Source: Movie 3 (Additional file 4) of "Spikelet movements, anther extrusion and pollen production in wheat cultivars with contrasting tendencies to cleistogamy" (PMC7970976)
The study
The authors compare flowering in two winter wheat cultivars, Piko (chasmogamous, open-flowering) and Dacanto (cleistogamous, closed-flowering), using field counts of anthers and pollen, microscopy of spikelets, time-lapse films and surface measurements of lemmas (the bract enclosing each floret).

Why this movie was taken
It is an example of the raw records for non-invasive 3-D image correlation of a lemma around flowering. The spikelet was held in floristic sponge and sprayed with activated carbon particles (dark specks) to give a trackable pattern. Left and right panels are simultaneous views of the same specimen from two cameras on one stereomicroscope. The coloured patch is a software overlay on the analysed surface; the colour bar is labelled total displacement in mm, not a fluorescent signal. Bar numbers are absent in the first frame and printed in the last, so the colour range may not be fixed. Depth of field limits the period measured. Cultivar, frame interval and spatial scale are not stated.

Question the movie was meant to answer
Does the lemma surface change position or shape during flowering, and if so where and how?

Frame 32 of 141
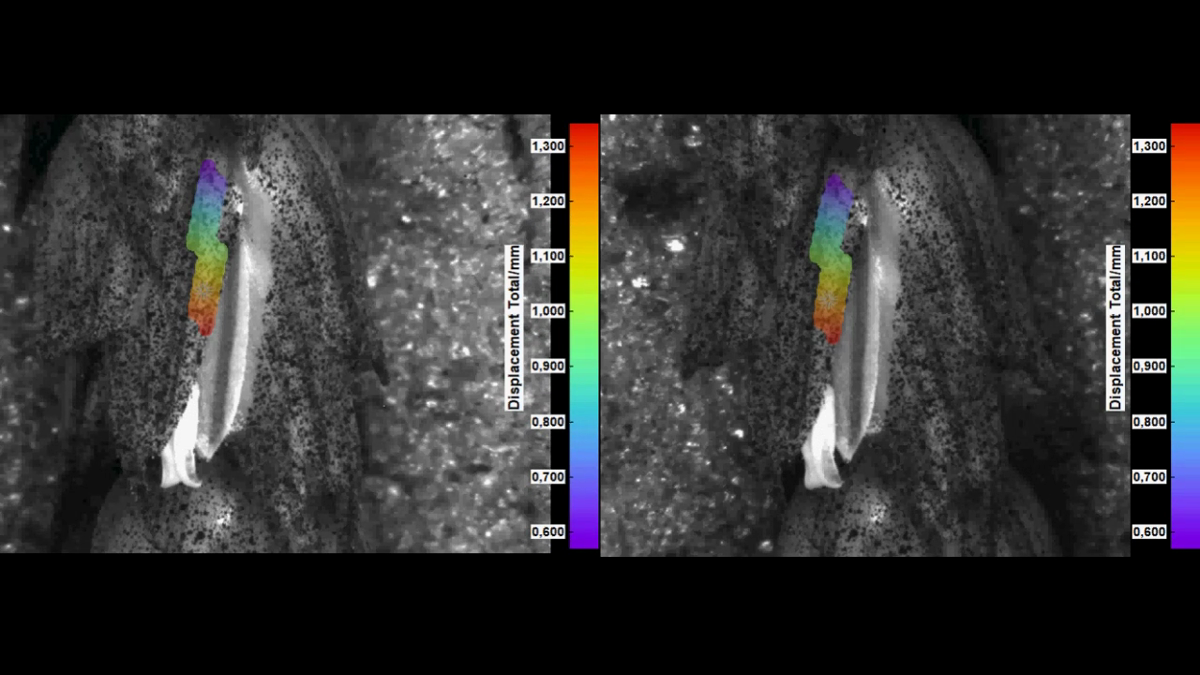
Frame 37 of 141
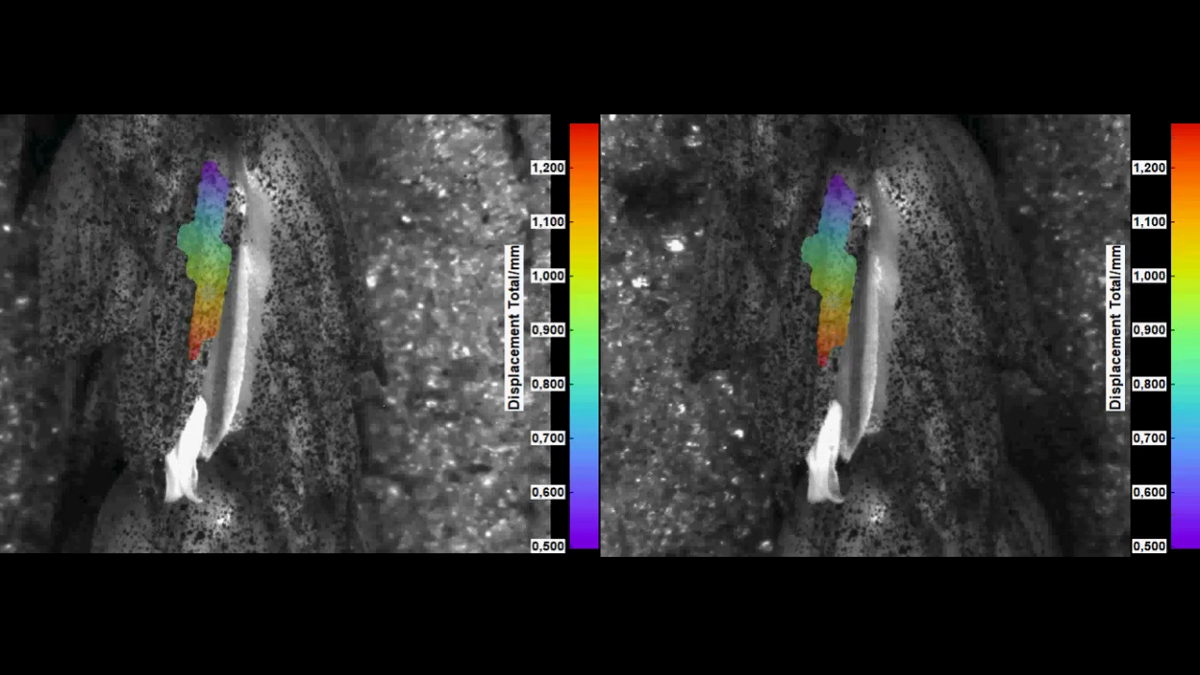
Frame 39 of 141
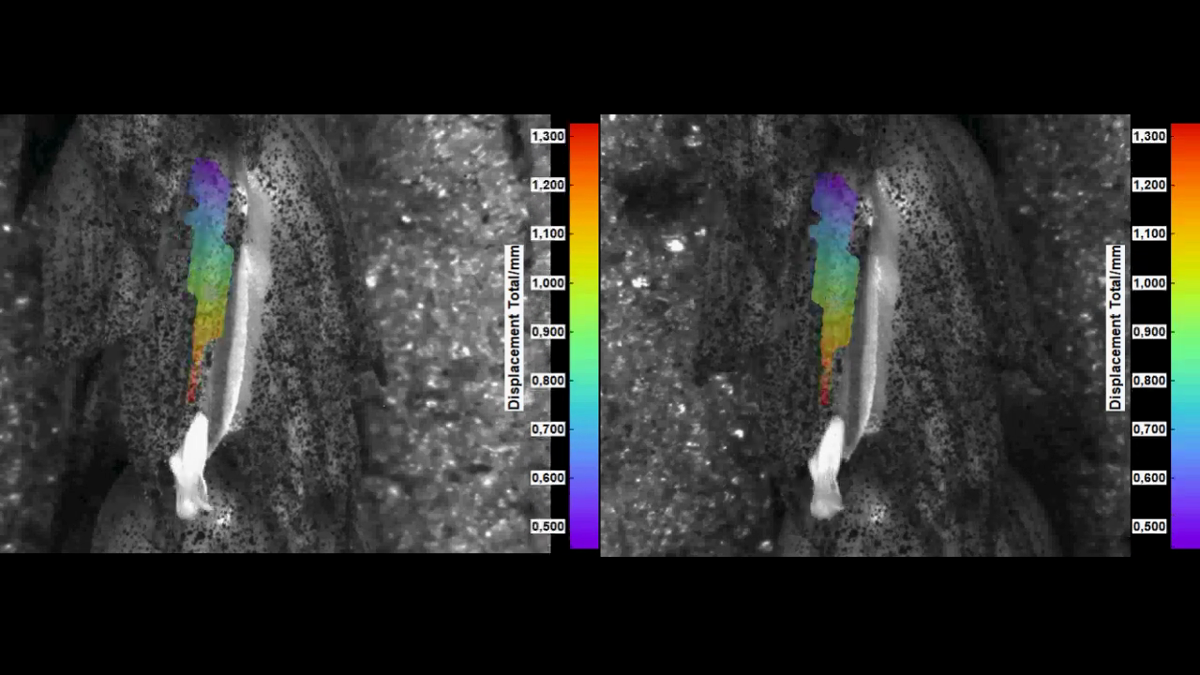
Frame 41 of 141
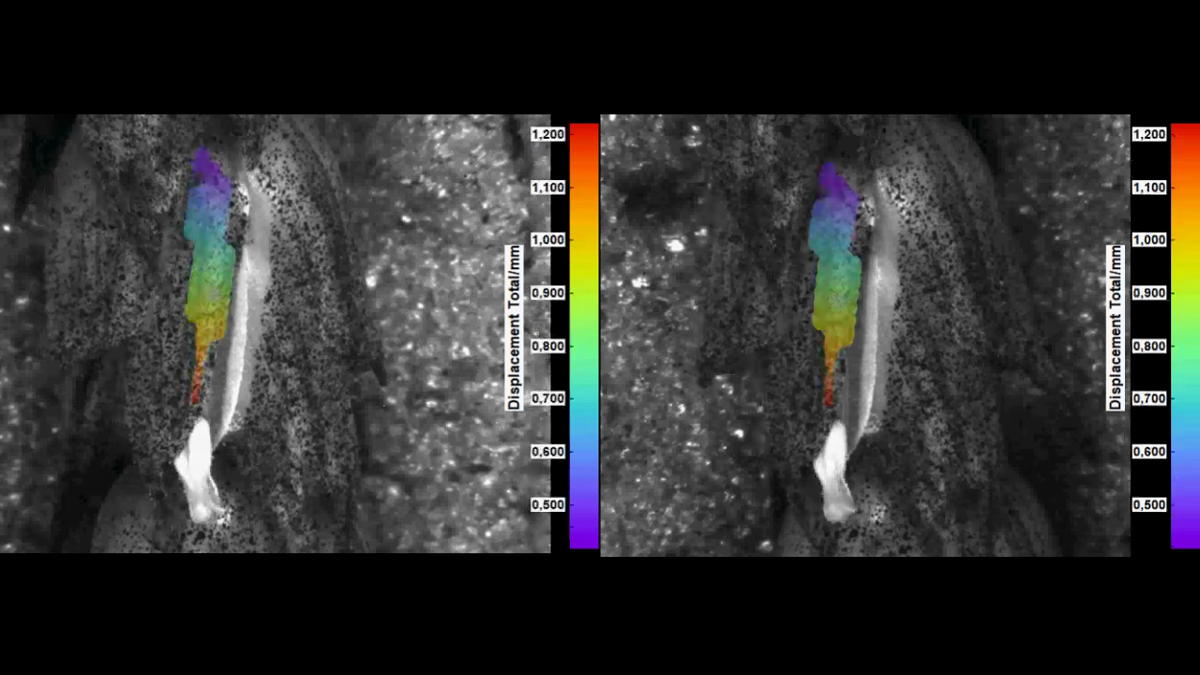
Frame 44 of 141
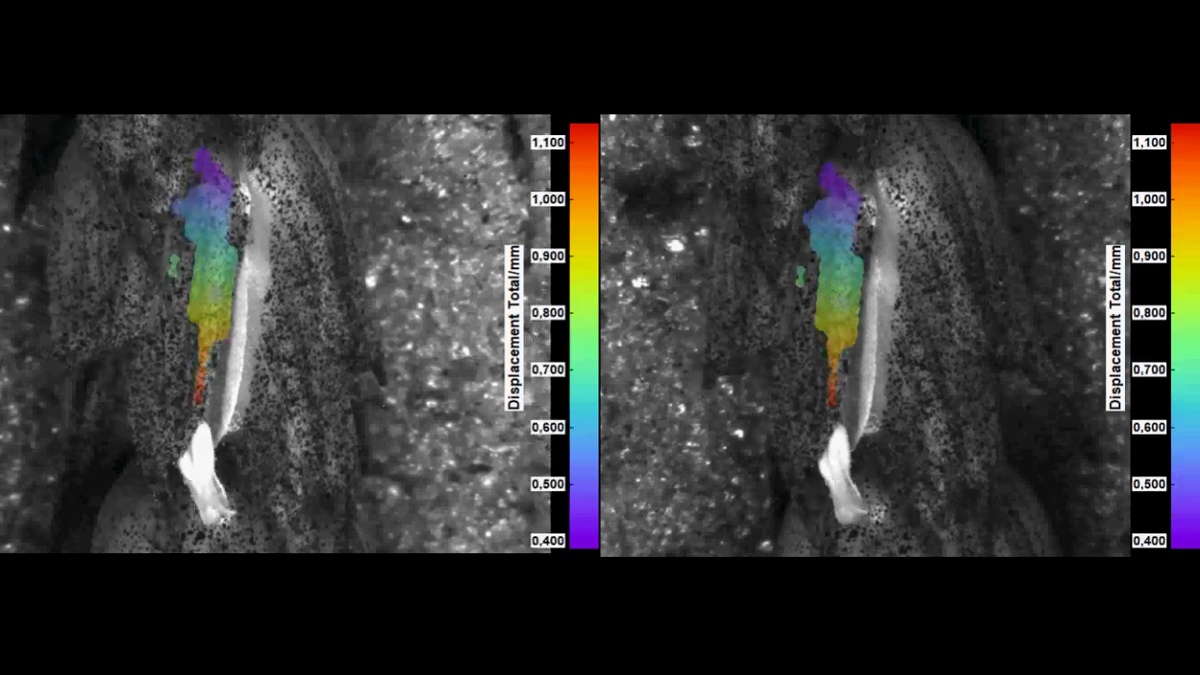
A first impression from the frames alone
Lemma closing starts slowly, speeds up, then slows, so it is not a simple elastic recoil. The hinge-side displacement, as read in the notes, falls from about 0.60 mm at the peak to 0.57 (frame 32), 0.50 (37), 0.46 (39), 0.42 (41), 0.36 (46) and 0.31 mm (53-57). Loss per frame therefore rises to a maximum around frames 37-41 and then decays. A bract released all at once and recoiling viscoelastically should return fastest at the start. A lag followed by acceleration fits better if something that supports the lemma, such as lodicule turgor or the bulk of the outgoing anther, is withdrawn gradually. From about frame 39 the tip-side losses shrink by a fairly constant fraction toward a non-zero level, so this late phase could be the passive part. The notes give turgor loss and recoil as joint causes and do not use the curve shape to separate them. Part of the frame 41 drop comes from the strip reaching nearer the hinge, and the record interval is not stated.

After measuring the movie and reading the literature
Wheat floret bract closes after a delay
In the one wheat floret filmed, the outer bract sprang open, stayed almost fully open for a few records, then closed fastest in mid-course and settled gradually while still partly open, as if whatever props it open is withdrawn progressively; the cause was not tested.

What is missing comes first. This is one lemma in one floret. The record interval is not stated, the lodicules cannot be seen, no recoil control exists, and the two other movies are too coarse to test it. The shape of closing is seen; its cause is untested.

A wheat floret opens when lodicules swell and lever the lemma outward, and closes when they collapse. Does the closing curve show the bract recoiling freely from its widest position, or being let down?

The first reader used the lower limit of the colour scale. Those readings are right but follow the edge of a mask that changes extent. I tracked six fixed patches and converted their colour to millimetres with each record's own scale, and tracked eight raw speckle patches in the two camera views. The movie holds about 58 evenly played records.

The shape survives. A point near the tip-side end rises from 0.74 to 1.27 mm in three records, changes by no more than 0.003 mm for two more, loses 0.02-0.03 mm per record, then 0.06-0.09 mm during frames 32-44, and tails off to 0.54 mm. Closing starts slower than its mid-course rate in 14 of 14 tracks, and a single exponential from the peak is the worst fit in all 14. The left-view background is still.

How the support goes is less certain. A support fading over about 4-6 records, followed by passive relaxation, beats a delayed abrupt release in 13 of 14 tracks; the point nearest the hinge does not decide. Residuals are serially correlated and the tracks share one lemma, so these counts measure consistency, not replication. After frames 34-37 one exponential is enough. The anther appears only at frame 25, after the lemma had levelled off, so it is not the opener; its exit overlaps the acceleration and it may hold the floret slightly open. Neighbouring bracts move too. Early records spaced about five to ten times more closely could mimic the effect.

The source paper plots mean lemma speed: in 2018 a second maximum near 4 min fits slow-then-faster closing, but the 2019 panel shows no clear one. Rice work already names a maintained-maximum stage. This is a cleaner single case of a largely expected behaviour. What is new is a fixed-point closing curve and the comparison of release models. A side finding: Fig. 11 appears to be this specimen, Dacanto lemma No. 2, and its panel captioned 'after the first phase of opening' resembles late-closing records near frames 53-63.

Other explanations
1) Abrupt release after a delay of about 4 records, then ordinary recoil: about 15%. For: simple, rmse 0.013-0.025, not distinguished at y175. Against: worse in 13 of 14 tracks. So 'not a simple elastic recoil' holds only for recoil beginning at the peak.
2) Anther as prop, its exit setting the pace: about 10%. For: it appears at fr 25 and its lower tip descends through fr 25-44, overlapping the acceleration; it remains in the mouth while the lemma stays partly displaced. Against: the lemma had levelled off at fr 20-24, before any anther was visible, so the visible anther did not open it; the hinge side follows nearly the same course.
3) Uneven record intervals: about 10%. For: interval nowhere stated; no clock in the film. Against: records play evenly and early ones would need to be about 5-10 times more densely sampled (instantaneous rate 0.00-0.04 at fr 22-32 v 0.14-0.21 at fr 37-51); anther exit in those same records would then be even faster (inference). Not excluded.
4) Neighbouring bracts pushing the lemma back: about 5%, or a contributor. The left bract moves about 13 px with it, and the right-hand lemma moves about 3 px left during closing.
5) Changing mask or colour scale: rejected by raw speckles in two views. Camera or specimen drift: rejected.

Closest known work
Nearest: PMC7970976 (source, opened), Fig. 7 plots mean opening and closing of wheat lemmas; the slow-then-faster closing is visible in the 2018 speed panel. Left as new: a single-floret, fixed-point closing curve showing lag, acceleration and exponential tail, and a comparison of release models.
PMC13189316 (passages opened): rice spikelets pass through opening, maintained maximum angle, gradual decrease, closed; lodicule autolysis and water return. Same sequence, another species, no rate analysis in passages read.
PMC5853862 (passages opened): wheat first opening 8-30 min, closes 'as the lodicule collapses'; no closing curve in passages read.
PMC5991738 (passages opened): rice closure by lodicule water loss to rachilla; what starts closing unknown.
PMC8764411 (passages opened): barley lodicules dehydrate through staged closing; staged, not timed.
No paper fitting wheat lemma closing kinetics found in 7 searches of openly licensed papers; older or closed literature not covered.

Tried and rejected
Automatic tick-label detection failed; replaced by comb fit seeded by reading labels. Tracking across the opening step (fr 14-15) fails, so no speckle-based opening curve is claimed; patch lem380 jumped at fr 53 and was not used. Two-equal-step relaxation fitted worse than lag+exponential in 6 of 6 points. Plain sigmoid was worse than lag+exponential in 6 of 6 points. Anther upper edge before fr 39 was clipped by the crop and not used. The idea that mask change creates the mid-course maximum was tested with fixed points and raw speckles and rejected.

